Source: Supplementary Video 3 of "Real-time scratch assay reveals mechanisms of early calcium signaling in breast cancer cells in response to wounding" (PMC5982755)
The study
The authors scratch confluent monolayers of human breast cells with a motor-driven, blunt glass pipette while imaging calcium on a confocal microscope, and test which calcium sources and signals between cells are involved.

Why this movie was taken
It tests the role of internal calcium stores. MCF-7 breast cancer cells were treated with 2 µM thapsigargin for 10 min, which blocks the SERCA pump and empties the endoplasmic reticulum store, then loaded with Fluo-4 (green, brighter when cytosolic calcium rises). Calcium is present in the bath. Left: Fluo-4. Right: simultaneous transmitted light; the large dark shape at the start is the pipette, which is moved horizontally across the field. 200 frames, 2 s apart; printed clock 00:00 to 06:38 (min:s). 10x objective, each panel about 1.3 mm wide; scale bars 200 µm.

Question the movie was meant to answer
With internal stores emptied, does calcium change after a scratch, in which cells, and for how long?

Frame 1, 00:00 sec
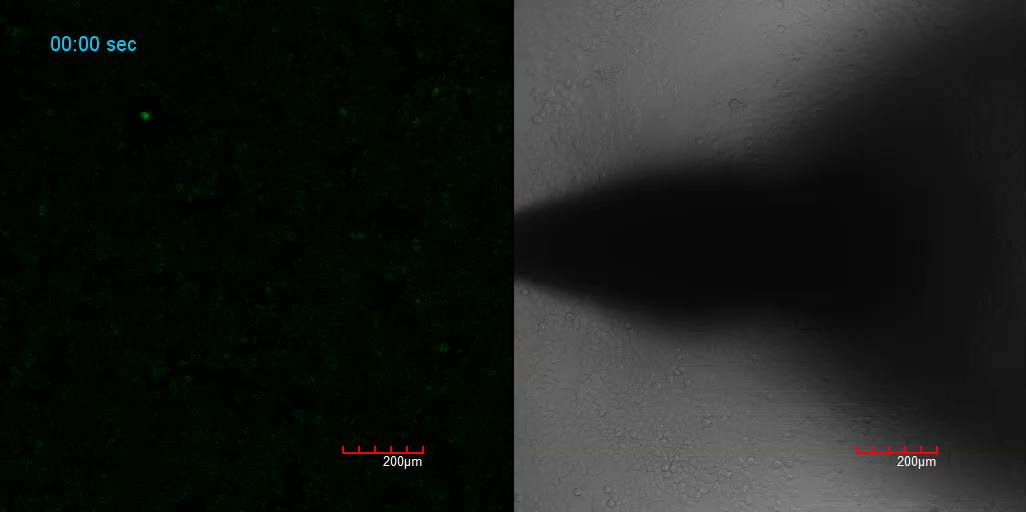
A confluent sheet of MCF-7 breast cancer cells is at rest, its cytosolic calcium held low. Epithelial cells normally keep it near 100 nM, about ten-thousandfold below the bath, using plasma-membrane pumps and SERCA, which loads the endoplasmic reticulum. In other epithelia, wounding lets calcium in through torn membranes and stretch-sensitive channels. Damaged cells also spill ATP, which acts on neighbours' P2Y receptors to make IP3 and release stored calcium; IP3 can also pass through gap junctions where cells are coupled.

If this is the thapsigargin movie, SERCA is blocked and the stores have leaked empty, so a rise after the scratch would have to come mainly from the bath. How far it spreads and how long it lasts would show what entry alone can support.

For now Fluo-4 is dim across the sheet, with one isolated bright cell, perhaps damaged or dying, and a few faint ones. Emptied stores should open Orai channels through STIM1, so this dimness suggests that any such entry is small or balanced by plasma-membrane pumps, though it cannot prove the stores are empty. The pipette already spans the field, its tip at or past the far edge, but no wound or calcium response is visible in the cells.

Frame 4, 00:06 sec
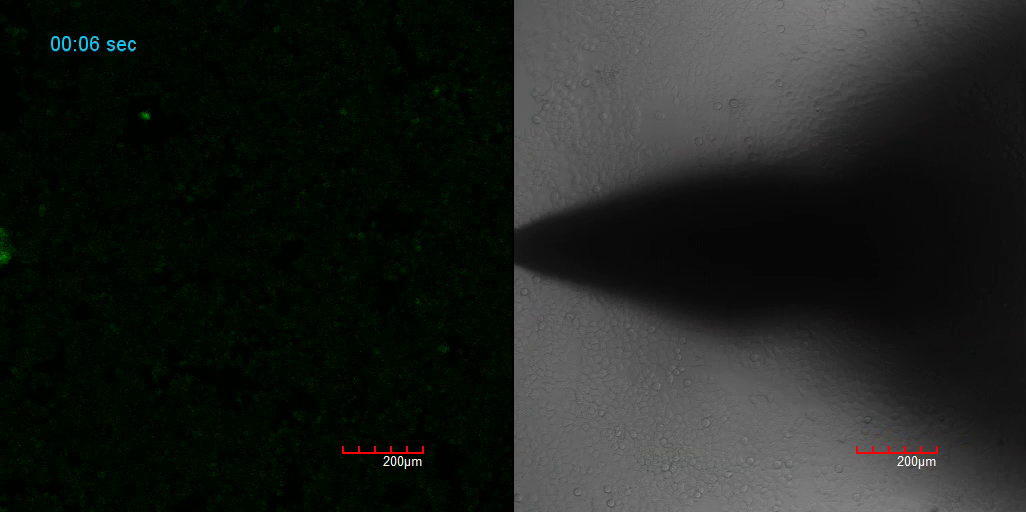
The first Fluo-4 signal of the scratch enters the field with the pipette tip: a patch roughly 100 µm across, cut off by the field edge, is absent at 00:04 and bright at 00:06. The pipette's tapered shadow has been sliding across the sheet since the start, at about 16 µm/s and then 22 µm/s, so the tip is already being dragged and is just arriving here. The patch therefore shows load reaching these cells, not the moment of first contact with the sheet, which probably lies outside the field.

Such a fast, local onset would fit calcium entering from the bath through torn membrane or stretch-sensitive channels, which needs no stored calcium. Release from incompletely emptied stores, or dye from broken cells heaped against the glass, could look the same at this stage. Cells farther away remain dim, and the isolated bright cell is unchanged, so no spread to neighbours is visible in the field. Whether ATP or gap-junction signals will recruit them cannot yet be judged, since these cells have been loaded for only a second or two.

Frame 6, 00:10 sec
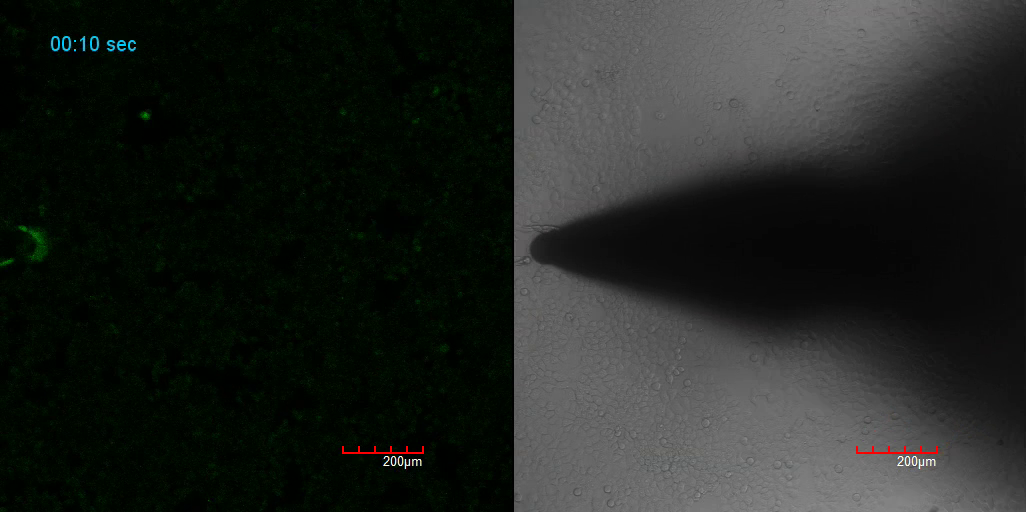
The pipette is dragging through the sheet, and a crescent of Fluo-4 signal only a few cells deep rides just ahead of its contact point. The crescent advances about 23 µm/s, in step with the tip. It may be cells raising their calcium under compression, stretch and tearing, but it may also include dye-filled debris pushed along by the glass. In the study's companion scratch with both stores and bath calcium removed, a similar ring travels with the tip and leaves almost nothing behind, so the crescent alone is weak evidence for calcium entry.

The cells left behind tell more. Most of the area that was bright at 00:06 is now dark behind the crescent, because its cells were torn away or burst, or because the signal simply moved on with the glass. Torn strands beside the tip mark the new wound margins, and one bright streak stays in place after the glass has passed, so some margin cells do hold raised calcium, which entry from the bath could supply even with emptied stores.

Cells farther to the sides remain dim, so no wave has yet spread beyond the contact zone, but only seconds have passed.

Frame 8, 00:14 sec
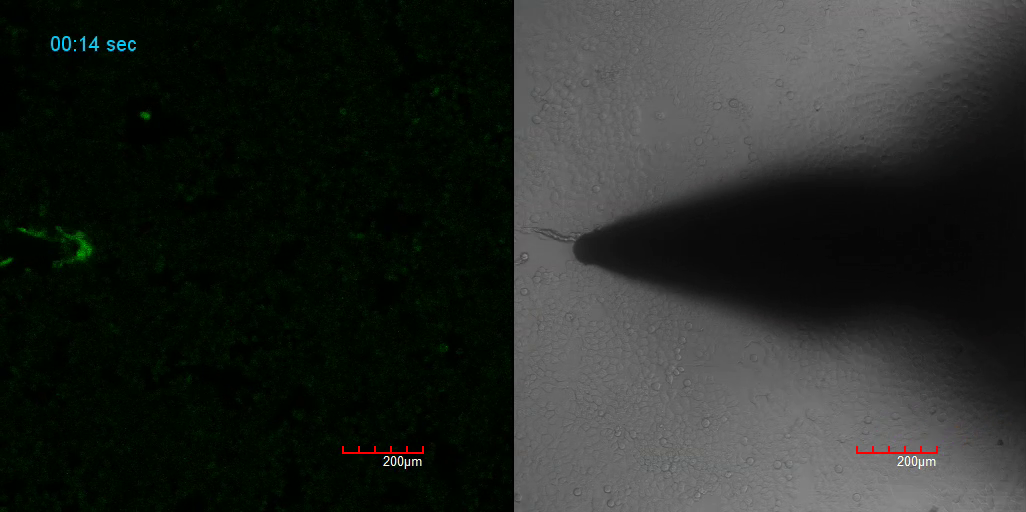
The pipette keeps tearing a channel through the sheet, and calcium rises in the cells it reaches. Tip and Fluo-4 front both advance about 100 µm in 4 s (some 25 µm/s), so direct mechanical loading, rather than a self-propagating wave, still sets the pace. Smooth, apparently cell-free ground behind the tip supports the earlier reading that the dark track marks removed cells.

The crescent is lengthening into a U as signal persists behind the tip. One arm overlaps a rope of peeled cells, probably held together by E-cadherin junctions. Its brightness may therefore come from damaged, detached cells, and partly from piled-up dye, rather than from intact margin cells. The streak on the opposite margin has stayed bright for at least 4 s, compatible with continued calcium entry or slow clearance without SERCA.

Cells beyond this narrow border remain dim, so neither ATP nor gap-junction signalling has produced a visible spread yet.

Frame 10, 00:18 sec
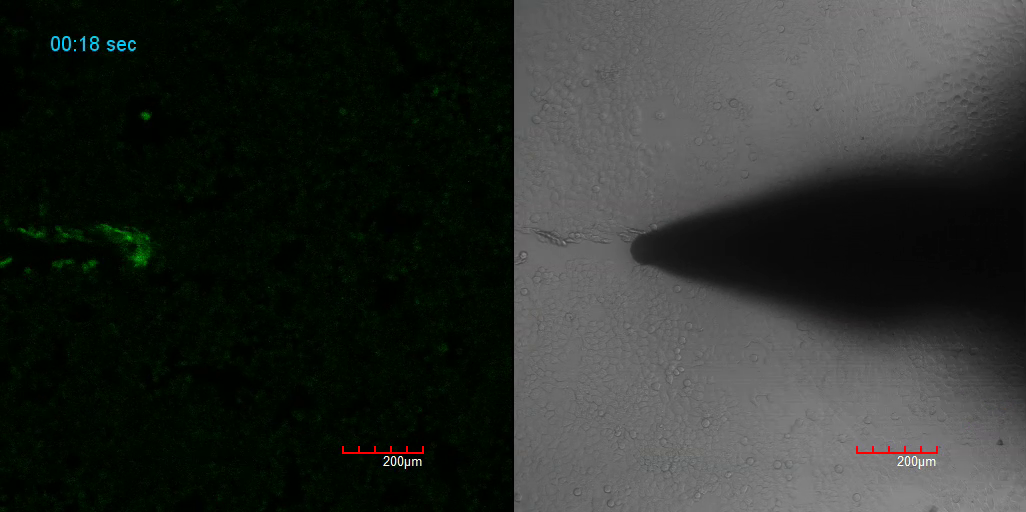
The wound now has two calcium-raised borders, and on the margin opposite the peeled rope the bright cells form a broken row, one or two cells deep, beside sheet that looks still attached. This strengthens the case that surviving edge cells respond, not only detached ones. The gaps suggest that neighbours differ in how much damage or stretch they took. On the rope side, torn and piled-up cells still confuse the reading.

The tip speeds up to roughly 35 µm/s and the Fluo-4 front speeds up with it. A self-propagating wave would not be expected to match the pipette's pace, so direct mechanical loading remains the likeliest trigger.

The first margin streak has stayed bright for about 8 s, which fits continuing entry from the bath or slow clearance without SERCA. Beyond the rope-side margin, near the start of the scratch, the clearest faint cell was already above its neighbours before the pipette arrived, so it was not recruited by the wound. One weaker spot right beside the rope is new, probably a cell strained at the edge; the rest of the sheet stays dim.

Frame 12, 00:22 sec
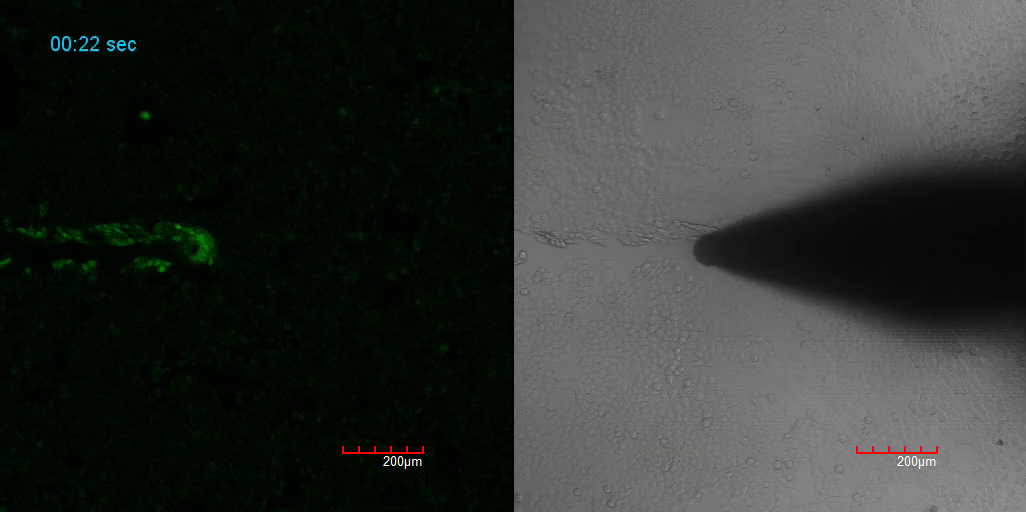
The calcium response stays tied to deformed cells. On the margin opposite the rope, a new patch of cells with raised Fluo-4 coincides with cells that look crumpled in transmitted light, while a dim gap separates it from the earlier row. This strengthens the idea that local strain or membrane damage decides which edge cells respond. Along the rope side, peeled and bunched cells form a longer, nearly continuous bright band.

Tip and Fluo-4 front both advance about 160 µm in 4 s (40 µm/s), still locked together, with the signal wrapping the tip and reaching only a cell or two ahead.

The earliest margin streak has now stayed bright for about 12 s. In the study's untreated MCF-7 scratch, calcium has spread about 150–200 µm from the middle of the cut within roughly 10 s of the tip passing, so the sheet beside the oldest wound here has had time to respond. It stays dim, as expected if emptied stores cannot answer IP3, although weak or blocked ATP signalling could look similar.

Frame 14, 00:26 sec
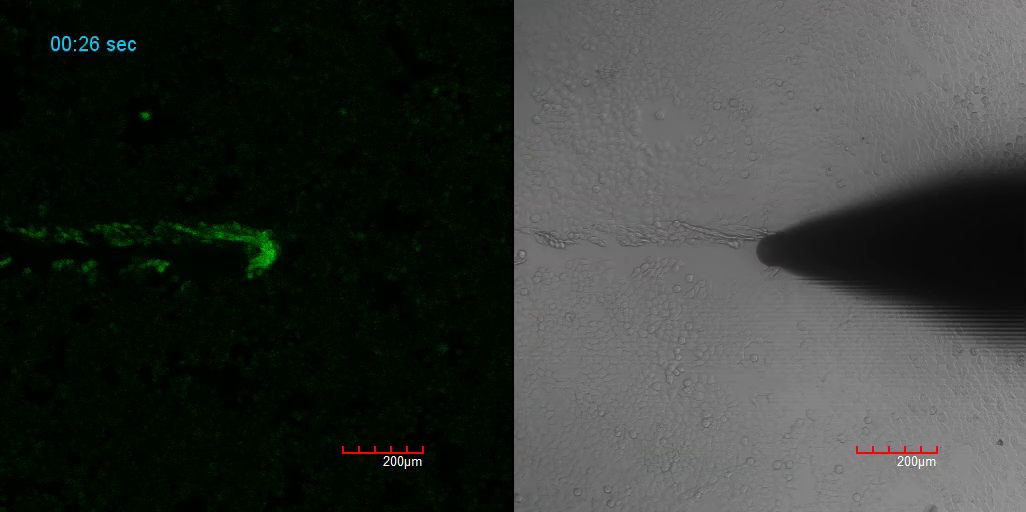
The pipette is now stretching attached cells as well as crushing them, and the most strained cells carry the strongest calcium signal. The rope behind the tip has been drawn into taut, parallel strands, still joined to the tissue being ploughed up. The matching Fluo-4 band is brighter and streaked along the pull, joining a brighter crescent. Tension carried across cell junctions probably tears membranes or opens stretch-sensitive channels. Part of the brightening may simply be more dye-filled cells heaped at the tip.

The other margin behaves differently: crumpled cells glow beside the tip, but roughly 200 µm of freshly cut edge behind them stays almost dark. Being next to the wound is therefore not enough, which again favours local strain or damage over a signal released evenly along the cut.

Tip and calcium front still advance together at about 40 µm/s. The oldest edge streak persists at about 16 s, and the intact sheet shows no spreading wave.

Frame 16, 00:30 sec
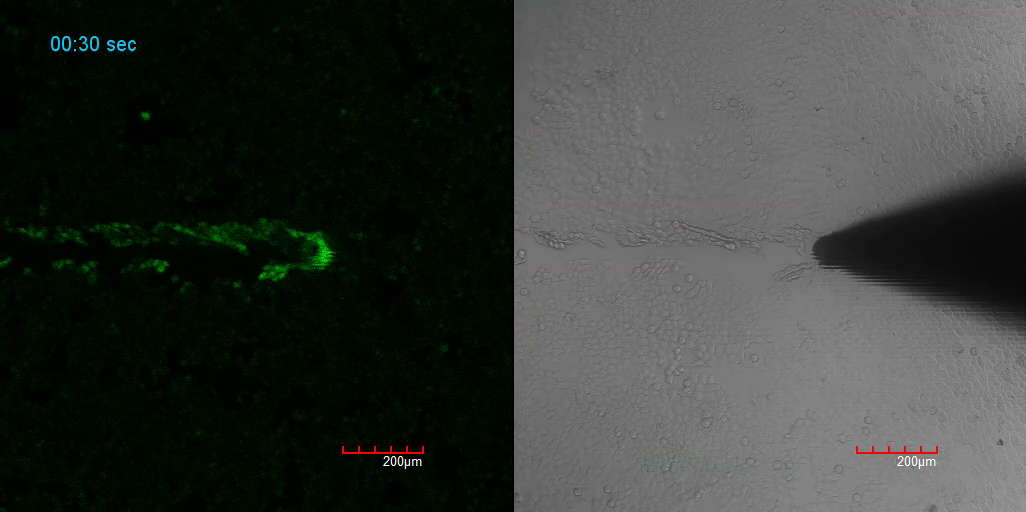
The strained tissue has partly let go of the pipette, yet its cells keep their calcium high. The taut strands that reached the tip now end about 150 µm behind it as a slacker, wavy rope, so they probably slipped free or tore. Their Fluo-4 signal persists after release, suggesting that calcium still leaks through damaged membrane or is cleared slowly without SERCA. The crescent at the tip is thinner, so part of its earlier brightness probably did come from heaped cells.

On the opposite margin, a flap of cells is being pulled into strands behind the tip and glows strongly, while most of the cut edge behind it stays dark. This again ties the response to deformation.

Tip and calcium front advance together at about 35 µm/s. The oldest edge streak has lasted about 20 s. A few faint cells now lie just outside both margins, possibly weak recruitment or mild strain; the wider sheet shows no wave.

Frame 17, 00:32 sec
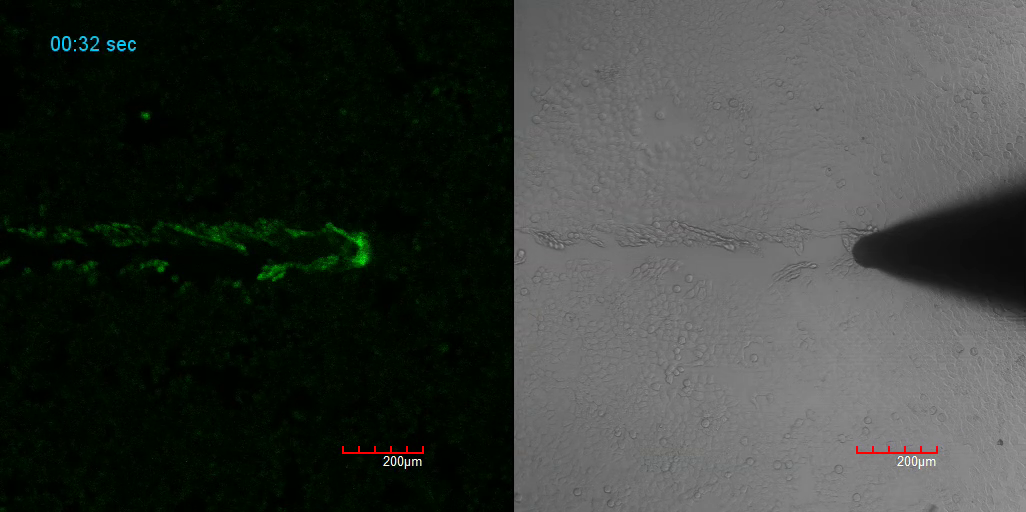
The pipette is passing its load from one group of cells to the next, and cells that have been released stay high in calcium. The flap on the margin opposite the rope, joined to the tip at 00:30, now ends about 90 µm behind it. Its attached end has barely moved, so the cells probably slipped off or tore at the tip while staying anchored to the sheet. Fluo-4 in the flap remains bright, so calcium outlasts the pull here too, at least over this one interval.

Fresh cells on both sides are being drawn into strands against the tip, and a dimmer calcium band now links the flap to the crescent, so strain recruits new cells within about 2 s. Tip and Fluo-4 front both advance roughly 45–50 µm/s, the fastest yet, which keeps direct loading as the likeliest trigger.

The oldest edge streak persists at about 22 s, while most of the intact sheet stays dim, as expected if calcium entry alone cannot sustain a spreading wave.

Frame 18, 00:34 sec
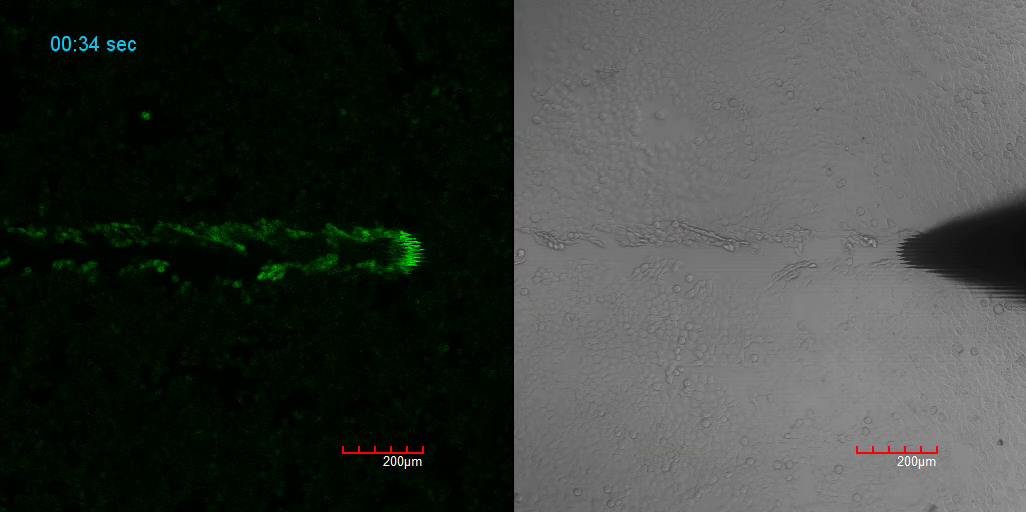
The pipette keeps transferring strain to new cells while those it drops stay high in calcium. The clump pressed against the tip on the rope side at 00:32 has been left about 50 µm behind as a bunched mass, probably because its junctions or its grip on the glass gave way. Fluo-4 there remains bright, and the flap dropped earlier still glows, so calcium again outlasts the pull in both groups, compatible with leaky membranes or slow clearance without SERCA.

Fresh strands on the opposite margin brighten behind the tip, extending both arms of the response. Tip and Fluo-4 front have each advanced roughly 110–130 µm, or 55–65 µm/s, though motion during the scan serrates both edges and blurs that estimate. The matching serration suggests that the brightest cells are being dragged or shaken with the glass.

The oldest edge streak persists at about 24 s, and the wider sheet still shows no wave.

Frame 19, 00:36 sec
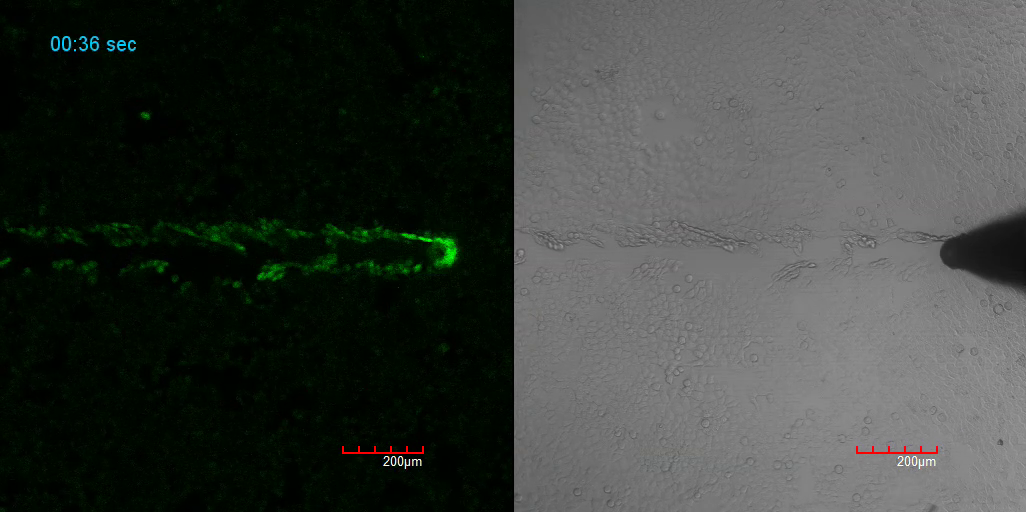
The pipette loads the rope-side tissue again, and the newly stretched cells raise their calcium. A small clump touching the tip at 00:34 is now drawn into a taut strand over 100 µm long, still attached to the glass, and its Fluo-4 is brightest toward the tip, where tension probably concentrates. Some of that intensity may be dye in bunched cells. The opposite arm follows less brightly, over looser strands that the tip has already left behind.

The clump dropped at 00:34 and the earlier flap have stayed in place, so both remain anchored, and both are still calcium-high without a visible pull, as leaky membranes or slow clearance would allow.

Tip and calcium front advance together about 80–100 µm. Both edges are now smooth, so the glass was probably nearly still while scanned: its motion looks jerky, making frame-to-frame speeds approximate.

The oldest streak has lasted about 26 s, and the wider sheet shows no wave.

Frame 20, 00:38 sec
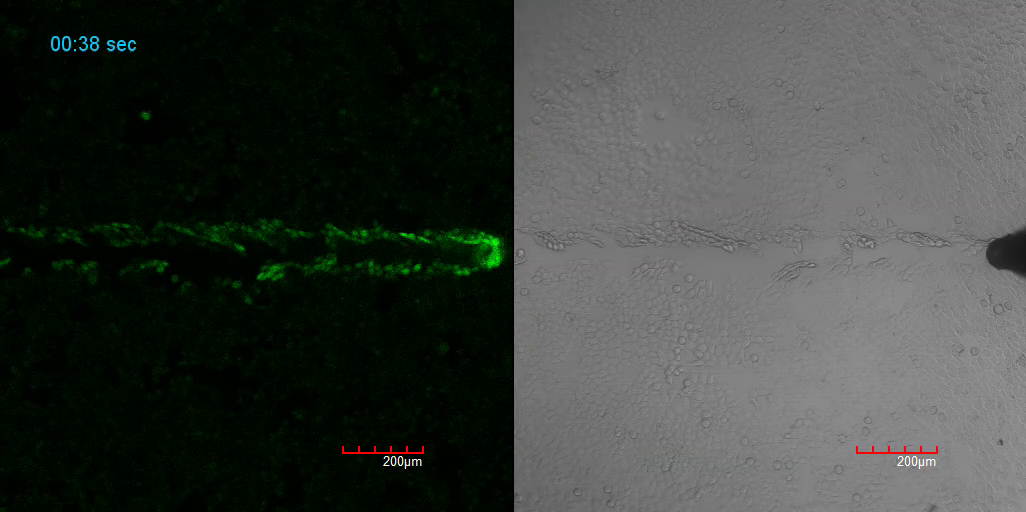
The pipette drops the rope-side strand and immediately loads the cells next in line, so calcium-raised tissue keeps being added at the moving contact. The strand that was taut at 00:36 is now a thicker, bunched rope ending roughly 90 µm behind the tip, and thinner new strands join the glass. Its free end lies about where the tip had been, so it barely recoiled, probably because it is still anchored or was stretched plastically.

Fluo-4 in that rope remains high but looks dimmer than under tension. Calcium entry may ease once the pull stops, although lost dye or altered shape could also dim it. Faint signal between the arms, just behind the crescent, overlaps cell remnants in the track, so clearance here seems incomplete.

Tip and calcium front both advance about 110 µm. The oldest streak persists at about 28 s and the wider sheet shows no wave. With the tip nearing the field edge, later frames can better test persistence without new strain.

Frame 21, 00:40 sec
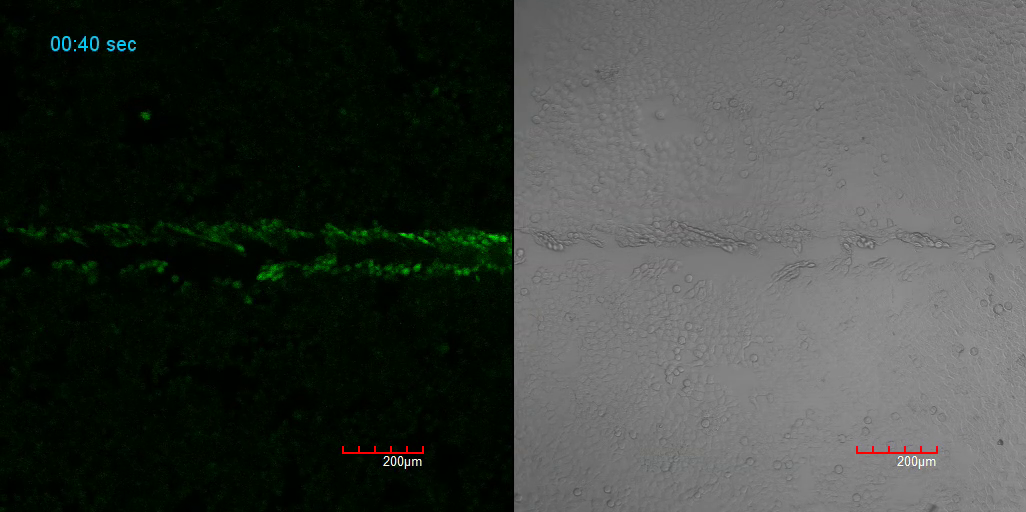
The mechanical load has gone, and the wounded cells now stay high in calcium without it. The pipette has left the field, either dragged past the edge or lifted. The last strands it held lie as a bunched clump ending near the tip's 00:38 position, so they slipped or tore free with little recoil.

The final crescent has become a broad patch spanning much of the last 150–200 µm of track. Cell texture remains there, which suggests that the glass crushed or skimmed some cells without removing them. Their Fluo-4 signal shows they still hold dye, so probably not all of them have burst. This qualifies the reading of the track as cell-free ground.

Both older arms keep roughly their shape and brightness, and the earliest edge streak has lasted about 30 s, compatible with leaky membranes or slow clearance without SERCA. The intact sheet shows no wave. From here, any change within the field should reflect clearance, dye loss or delayed signalling rather than new strain.

